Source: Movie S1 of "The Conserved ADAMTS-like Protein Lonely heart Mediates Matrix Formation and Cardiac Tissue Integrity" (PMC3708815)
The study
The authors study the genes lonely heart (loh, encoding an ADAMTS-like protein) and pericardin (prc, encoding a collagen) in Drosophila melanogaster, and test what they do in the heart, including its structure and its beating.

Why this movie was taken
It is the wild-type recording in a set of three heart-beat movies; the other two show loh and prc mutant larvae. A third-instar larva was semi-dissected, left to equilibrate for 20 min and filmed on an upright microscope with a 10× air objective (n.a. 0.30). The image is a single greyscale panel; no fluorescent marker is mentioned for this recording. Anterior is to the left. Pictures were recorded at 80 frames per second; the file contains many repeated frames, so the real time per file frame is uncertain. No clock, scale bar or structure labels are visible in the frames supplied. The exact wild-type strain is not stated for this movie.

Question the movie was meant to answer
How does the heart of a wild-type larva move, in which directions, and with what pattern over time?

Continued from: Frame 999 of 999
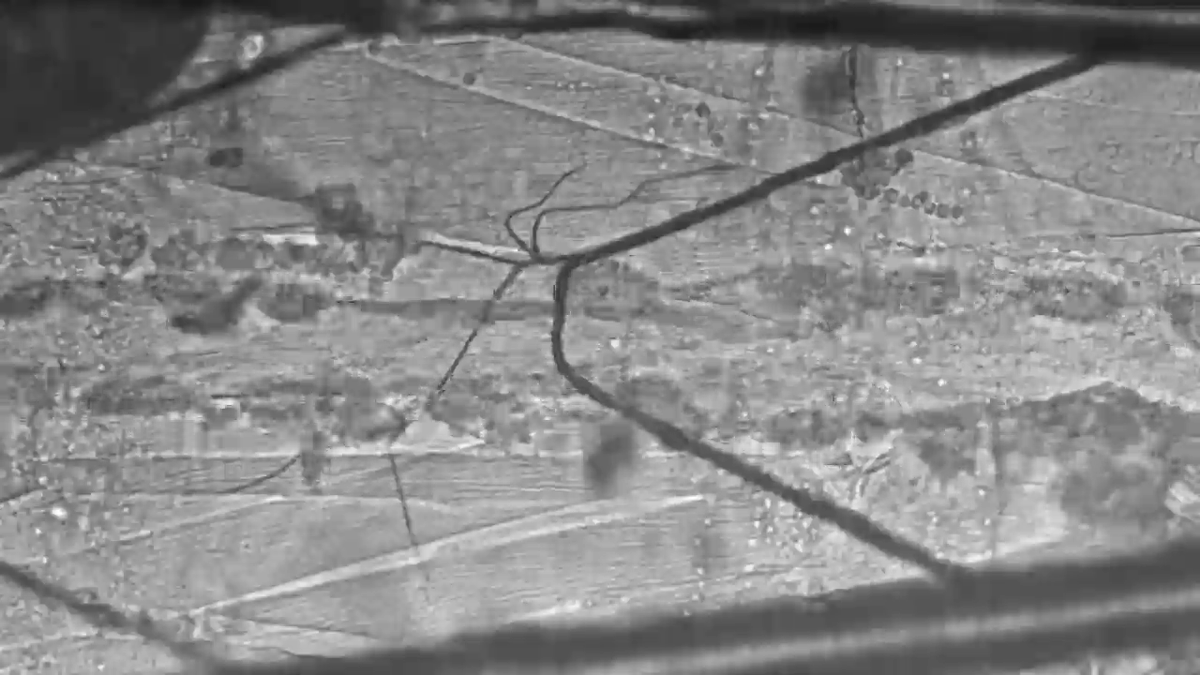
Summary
The larval heart is a muscular tube whose cardiomyocytes narrow the lumen and which must then be reopened, probably by alary muscles and the pericardial matrix. Frame 1 catches the walls drawn inward as taut bands. By frame 7 they have sprung outward and the pericardial cells have rounded up. The tube then rests open until about frame 19 and has contracted by frame 23.

After that first systole, 49 contractions begin by frame 999, with none missed. The walls are mostly closed for a little over a quarter of each cycle. Contraction is faster than reopening, which ends in a slow settling. In the anterior stretch the pale lane narrows by roughly 40%; the stroke looks smaller toward the posterior. The walls return to similar positions each time, so the suspension shows no slackening. Body-wall muscle and large tracheae stay nearly still, which makes the movement the heart's own. The cycle takes about 21 file frames until about frame 795, then shortens over a few beats to about 18. Repeated frames prevent conversion to beats per second.

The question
The movie answers the question partly. Both walls move inward toward the midline and outward again (frames 1, 7, 19 and 23), and pericardial cells travel with them. There is a smaller lengthwise movement: in systole the anterior tissue shifts slightly backward and the posterior tissue slightly forward, as if the tube also shortens. The pattern is regular, complete strokes with a long open phase. Along the tube the strokes are nearly synchronous. Averaged over the beats, anterior and posterior stretches differ by about 0.2 file frame or less. One wall relaxes slightly earlier at the posterior in most beats, but the other shows no such order, so direction remains unresolved. In other work, larval hearts pump hemolymph toward the head [PMC11925464]. What loh and prc contribute cannot be read from this wild-type movie. Elsewhere, loss of Pericardin detaches nephrocytes and collapses the lumen [PMC5936059].

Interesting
1. Late beats are closer together, and the contracted and open phases shrink in about the same proportion, roughly 14%. The pacemaker and the muscle's kinetics may both be speeding up, perhaps from warming, light or continuing adjustment to dissection. A change in frame repetition would look the same. I am sure of the change in file frames but not in real time. Original timestamps and longer recordings at controlled temperature would test it.

2. The whole visible stretch contracts almost at once, and then relaxes almost at once. Fast conduction between coupled cardiomyocytes would do this, with any wave crossing the field too quickly to see. The slight posterior lead in relaxation on one wall could be real, or could arise because the anterior wall has farther to travel. I am fairly confident of the near-synchrony and have low confidence in any order. Cardiomyocyte calcium imaging alongside uncompressed, faster wall tracking at several positions would test it.

3. Pericardial cells flatten or stretch in systole and round up in diastole, so a matrix probably ties them to the wall. I am fairly sure of the shape change, less sure of the tether, because neighbouring tissue could also push them. Labelling Pericardin and nephrocyte membranes, then cutting the connections by laser or comparing prc mutants, would test whether the cells still follow the wall.

